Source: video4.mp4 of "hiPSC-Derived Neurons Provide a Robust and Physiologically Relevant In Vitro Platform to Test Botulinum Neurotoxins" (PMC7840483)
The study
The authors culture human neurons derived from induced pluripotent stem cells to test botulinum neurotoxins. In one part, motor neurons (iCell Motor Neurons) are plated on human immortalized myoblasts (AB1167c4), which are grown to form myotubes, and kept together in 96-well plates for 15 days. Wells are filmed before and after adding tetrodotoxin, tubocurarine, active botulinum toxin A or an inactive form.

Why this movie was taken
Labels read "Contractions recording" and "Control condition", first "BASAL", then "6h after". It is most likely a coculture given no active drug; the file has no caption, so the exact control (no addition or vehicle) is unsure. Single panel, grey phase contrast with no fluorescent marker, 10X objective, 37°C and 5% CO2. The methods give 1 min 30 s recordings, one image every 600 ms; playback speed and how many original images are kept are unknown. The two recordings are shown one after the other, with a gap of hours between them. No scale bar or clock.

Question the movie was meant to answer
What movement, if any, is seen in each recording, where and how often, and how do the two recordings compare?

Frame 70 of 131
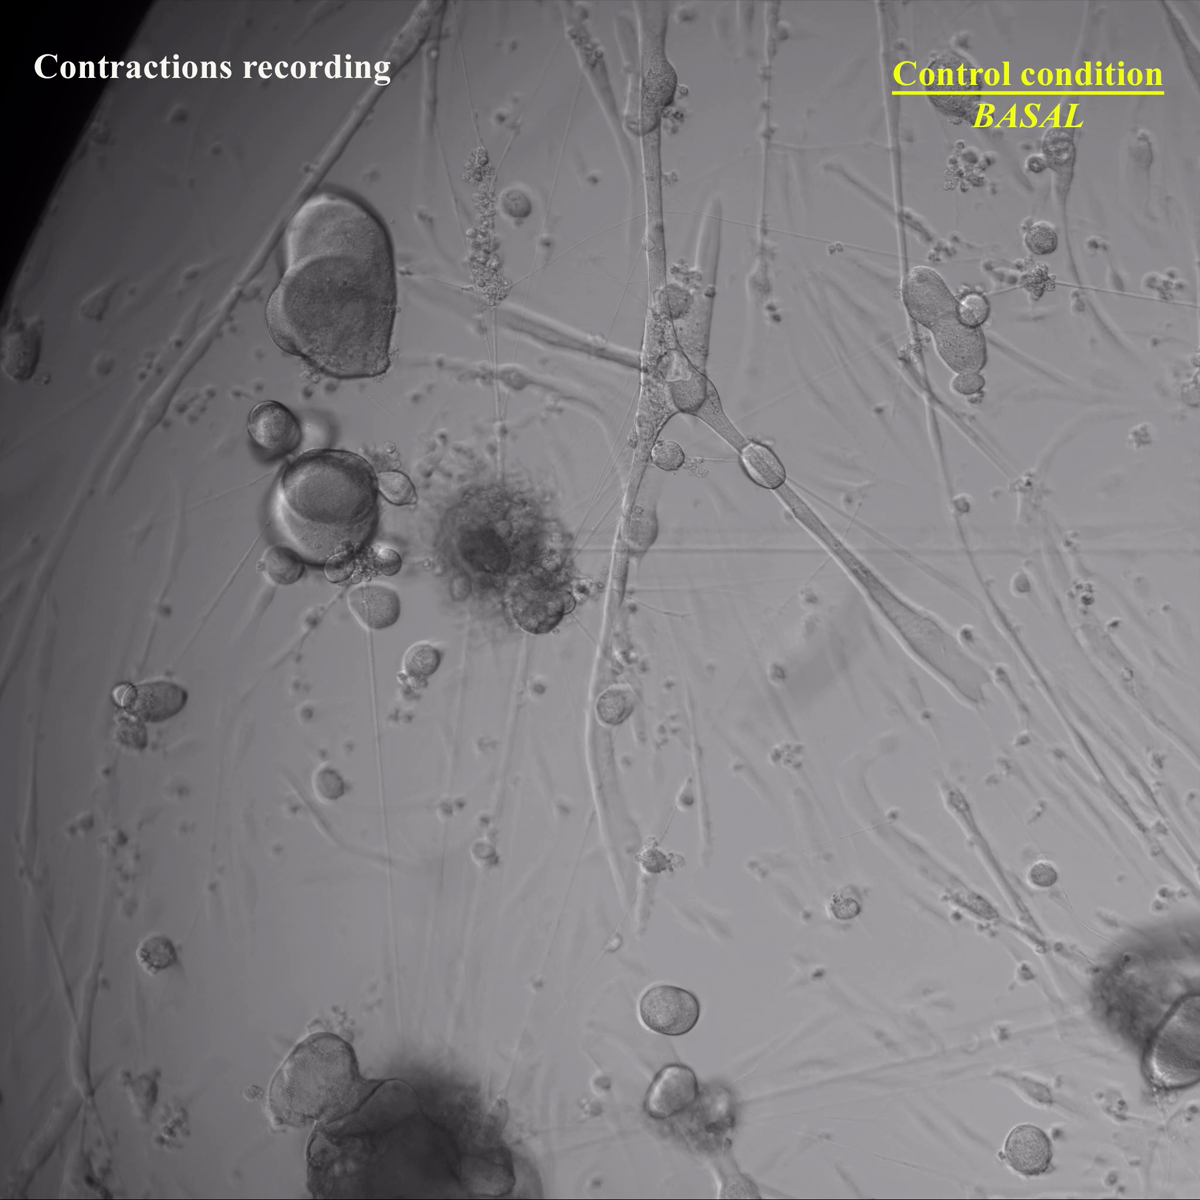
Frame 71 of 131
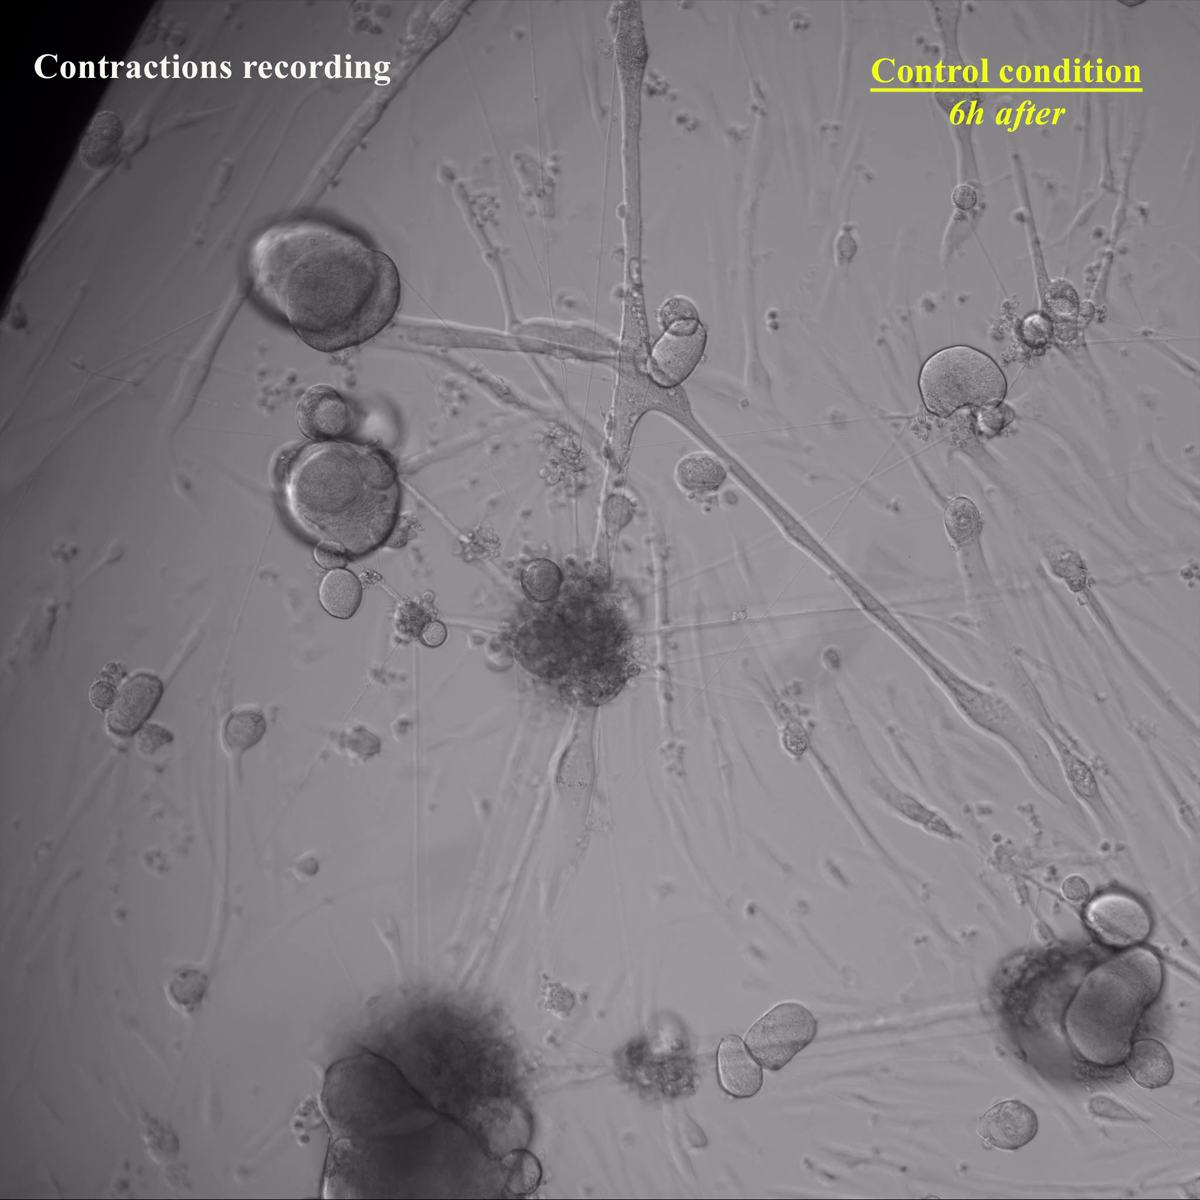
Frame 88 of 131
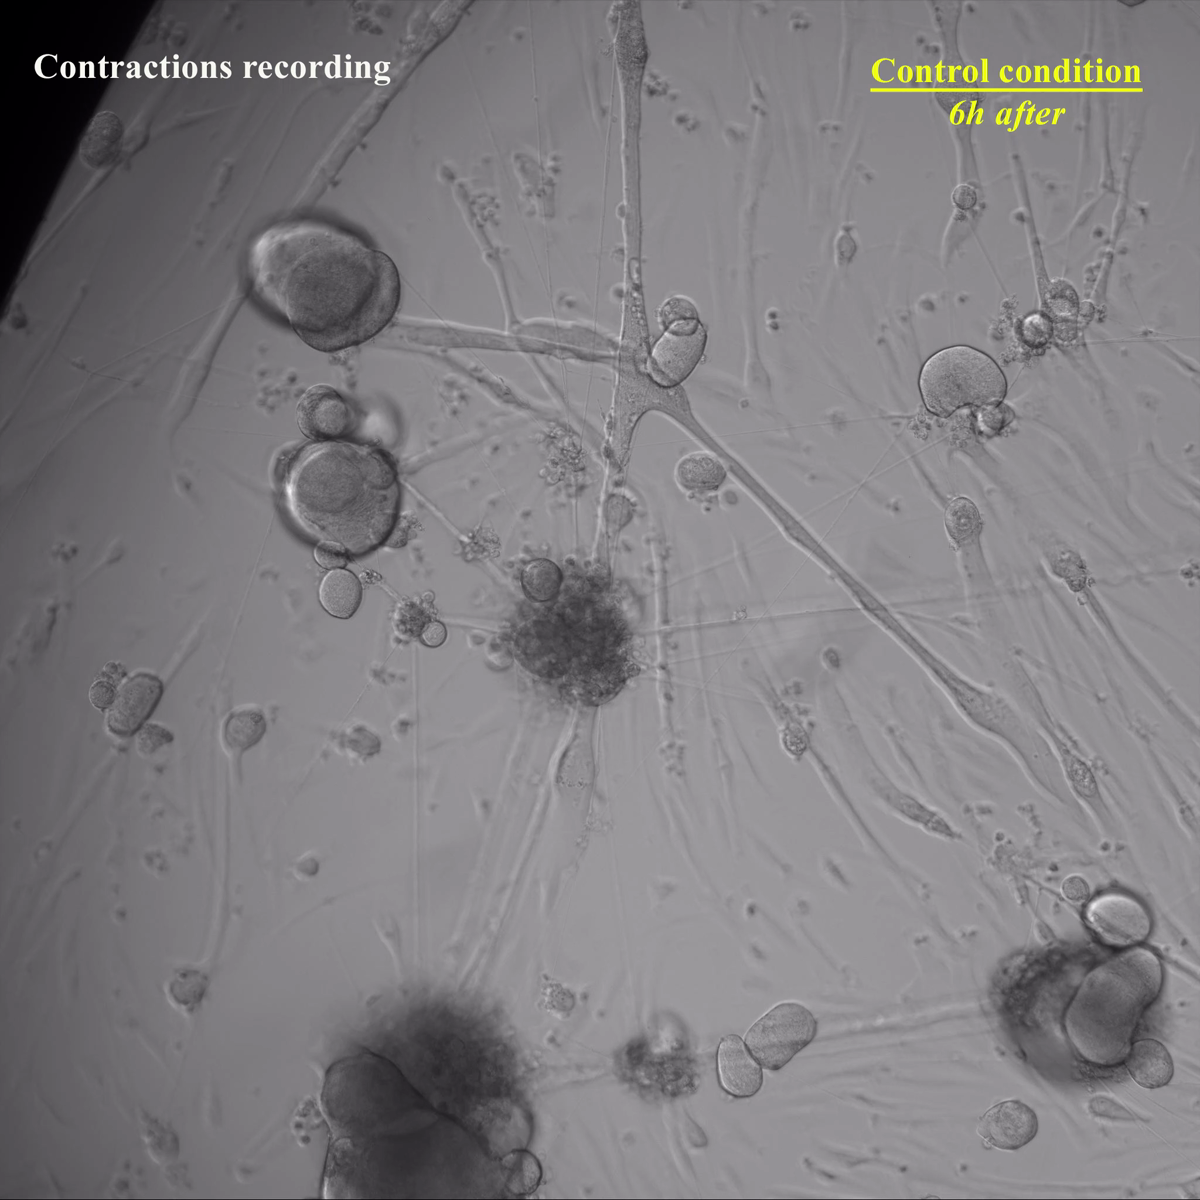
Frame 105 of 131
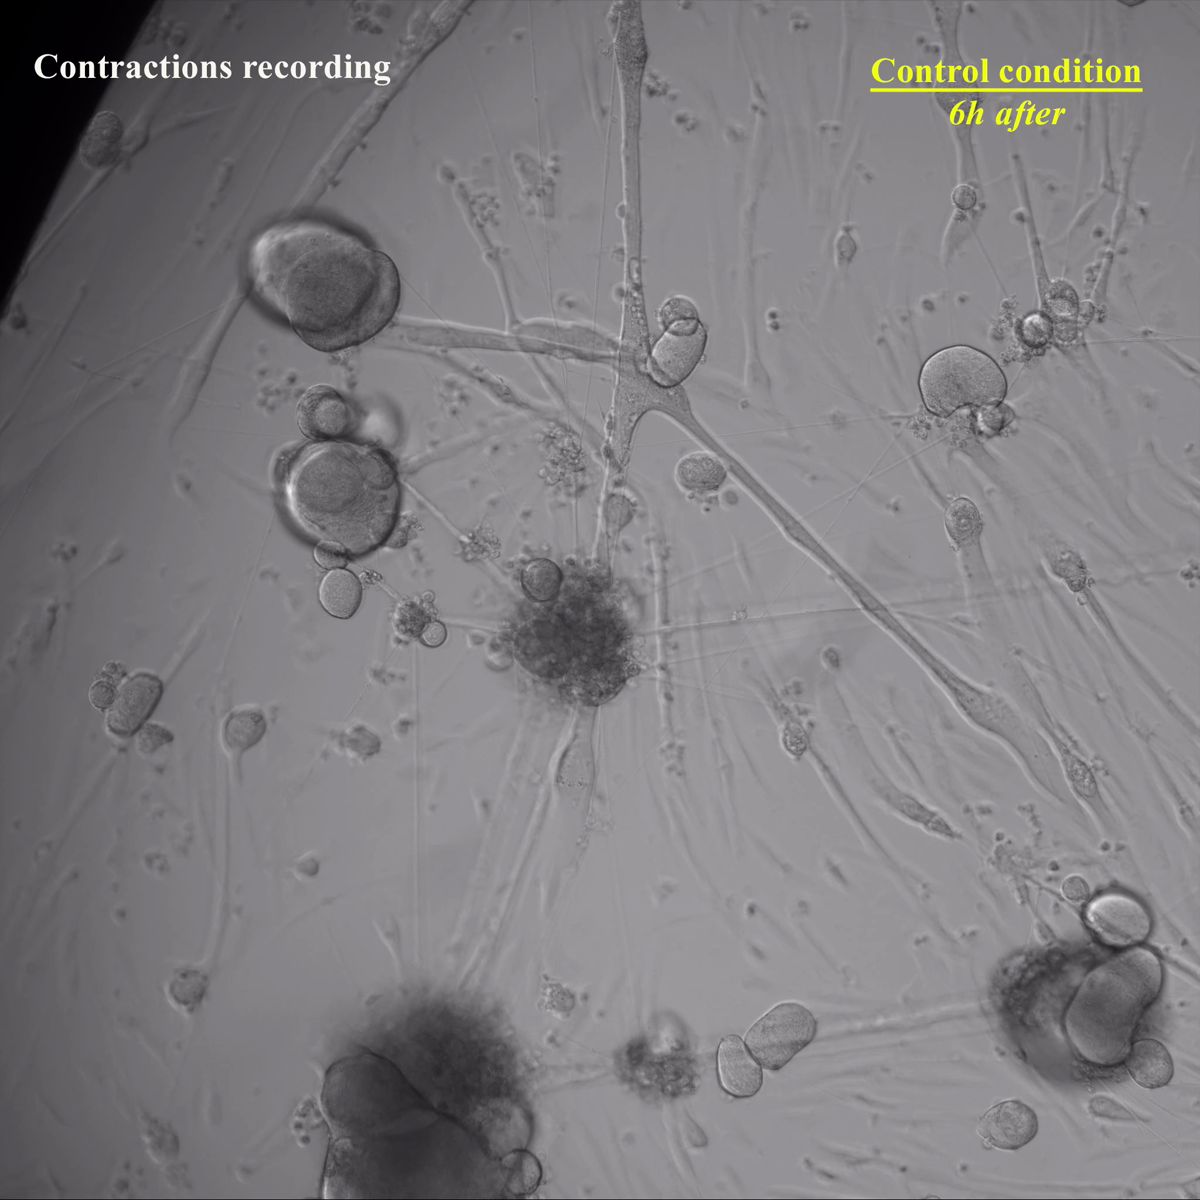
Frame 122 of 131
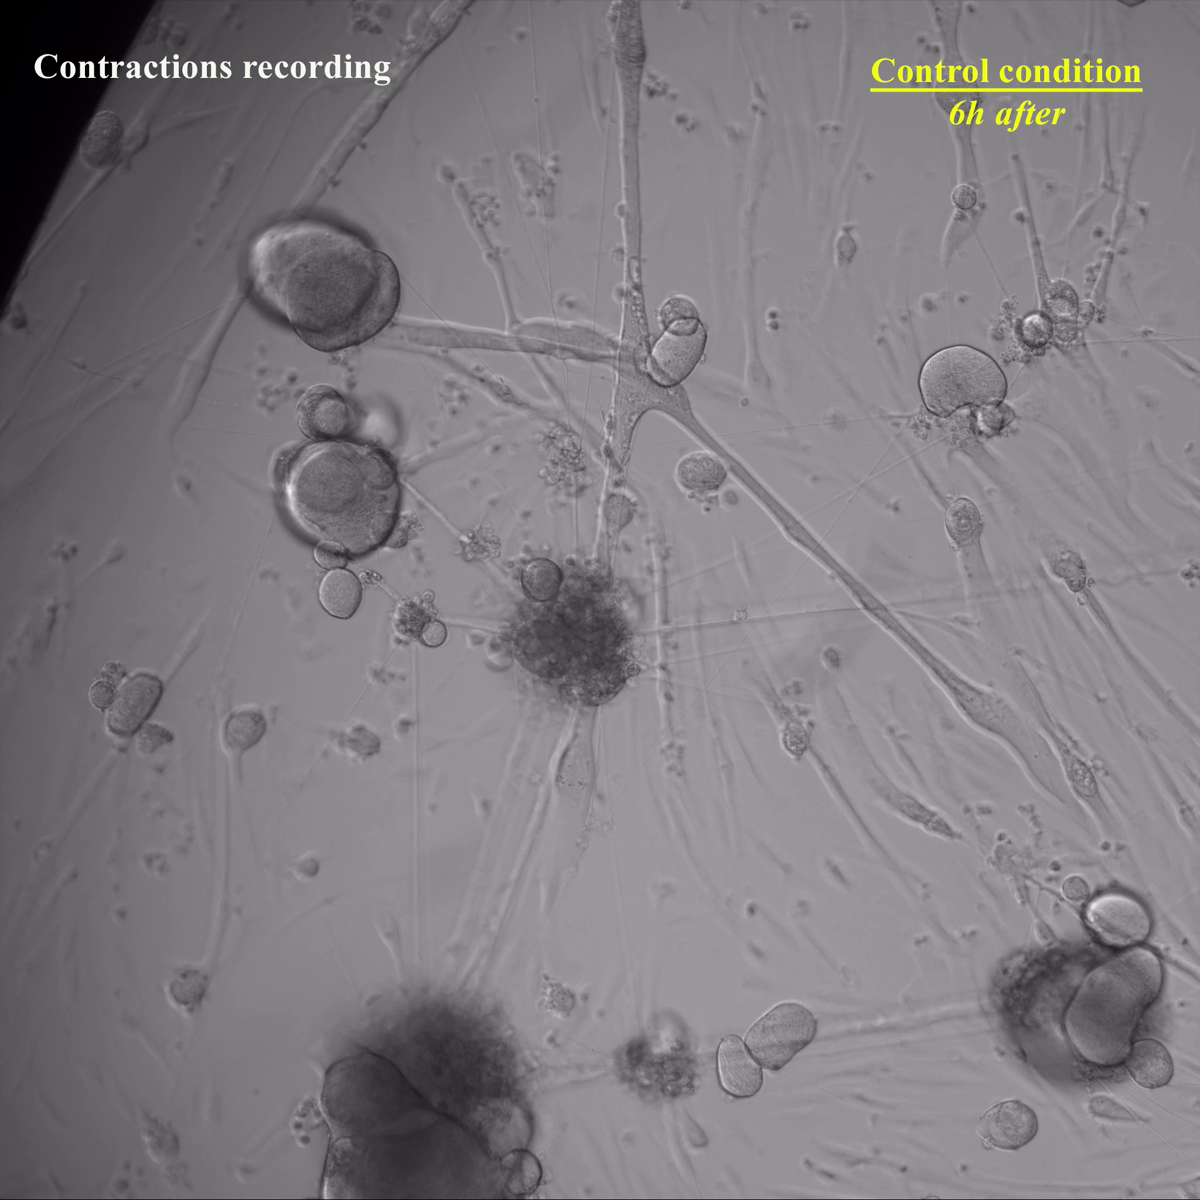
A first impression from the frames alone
The smooth lower arm is no longer recognizable at 6 h, so lost anchorage could explain the reversed pull. Seen: at baseline the lower arm is a broad, smooth band with a rounded bulge, running far below the junction. At 6 h the clump lies over its upper part, but no comparable band appears below the clump, only a granular strand and cords. The notes call the arm partly hidden; it may have thinned, retracted or detached. Inference: at baseline the junction was drawn toward this arm. If its far anchor failed, the same contractile cell would pull the junction toward the arms still anchored, with no change in innervation.

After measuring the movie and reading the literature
Muscle arm changed shape but seems still tethered
In one branched muscle cell filmed six hours apart, one arm became partly covered by a cell clump and changed shape, yet in all 11 twitch frames of the later film the stretch of arm beside the junction was lengthened instead of following it, so a complete loss of its foothold is unlikely to be why the twitch reversed direction.

What could not be tested comes first. Nobody refocused through the clump, filmed the gap, cut the arm or recorded calcium. The cause of the reversal is therefore unknown, and everything below concerns one cell in one well.

A branched myotube in a human nerve-muscle coculture is filmed twice, about six hours apart, with no active drug. The first reader could not recognise its lower arm in the second film and suggested that a lost foothold reversed the pull on the junction.

The reversal is real: the junction moves down about 0.7 pixel in 14 of 14 event frames (7 separate runs) and up by as much in 11 of 11 later ones (10 runs).

The loss of the arm is only partly real. A granular clump hides about 145 pixels of its path. Above it an arm with a rounded bulge is visible. Below it a band emerges with similar edge contrast and, by eye on the profiles, somewhat greater width; it then fades to a pale sheet with faint tips near the old end height. That this is the same arm is inferred.

The motion argues against full release. At baseline the stretch between the junction and the lower bulge shortened in 14 of 14 event frames. Later, the stretch between the junction and the nearer bulge lengthened in 11 of 11, for three patch sizes. Below the clump the band rises in 11 of 11, more than its far end each time. A freed arm should ride along with the junction.

Three measurements speak against my reading. The clump rises more than the bulge above it in 11 of 11, so something else also moves it, perhaps cords or another arm. The far part of the arm moves about 0.2 pixel, where it was almost still at baseline, which fits a softened tether. And shortening of the upper arm, my first candidate for the cause, held in 2, 9 or 11 of 11 frames depending on patch size, so it is only a guess.

Other parts of the cell changed too: a broad tongue and a bead are gone. Arms changed shape in 2 of 2 other paired movies, both drug-treated, where reversal could not be tested because no coherent twitch was seen after drug.

The paper's Figure 7 and Supplementary Figure 4 count contractions only; Supplementary Figure 3 shows stained myotubes alone. Delamination of myotubes on plastic is known (PMC7411013). What remains is a single unexplained change of pull. Interest is low.

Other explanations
1) Far anchor failed or weakened and caused the reversal (first reader): about 15%. For: distal part fainter, granule row at y 785, distal motion larger than at baseline. Against: lengthening beside the junction in 11/11, motion fading toward the end in 11/11, tips near the old height. Full release fits worst; partial weakening is not excluded.

2) Remodelling of other arms set the new direction: about 20%. Seen: the broad tongue near (700,200-380) and the bead at (765,465) are gone and a rounded body sits at (680,350) at 6 h. Untested.

3) Changed innervation or excitation pattern: cannot be tested here (no calcium or labels); may overlap with the others.

4) Occlusion, focus or parallax making the arm seem lost: contributes to the appearance. It cannot produce opposite signs within each recording (14/14 against 11/11 frames). The two fields could not be rigidly registered.

5) The band below the clump is a different cell: possible; motion with the clump in 11/11 shows coupling, not identity.

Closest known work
Nearest opened: PMC7411013 (passages). It says myotubes tend to delaminate after about a week on conventional plastic, and marks points displacing in spontaneous contractions on gels. Same: myotube adhesion on plastic is known to fail. Differs: C2C12, no branched cell followed across hours, no reversed pull.
PMC9299844 (passages): heart-cell sheets on rigid surfaces show multiphasic motion almost eliminated by detaching and returning on reattachment. Same: attachment shapes recorded motion. Differs: heart cells, sheets, time course.
PMC8647380 (passages): same group, near-identical assay with MUSCLEMOTION on the same myofiber; no arm fate or direction in the passages read.
PMC10165398 (abstract opening only): partial adhesion loss triggers rounding. PMC4574010 (abstract opening only): transient myotube persistence in 2D.
Left as new: only that one untreated branched myotube reversed its pull across 6 h while its lower arm changed shape and still resisted; a single case, cause unknown.

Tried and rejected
Upper-arm shortening as the shown cause: depends on patch size, so dropped as a finding. Whole-image correlation gave about (+55,+75) px, apparently from out-of-focus smudges, conflicting with the well edge and cells; not used. Template matching mostly low scores; SIFT unavailable. Video5 and video6 motion maps: coherent twitch fields basally; after drug only small uniform jitter in video5 and none in video6, so reversal untestable. Single-edge patches are unreliable along the edge. The y 900 patch has weak texture (quiet sd 0.10-0.15 px, as large as its signal).

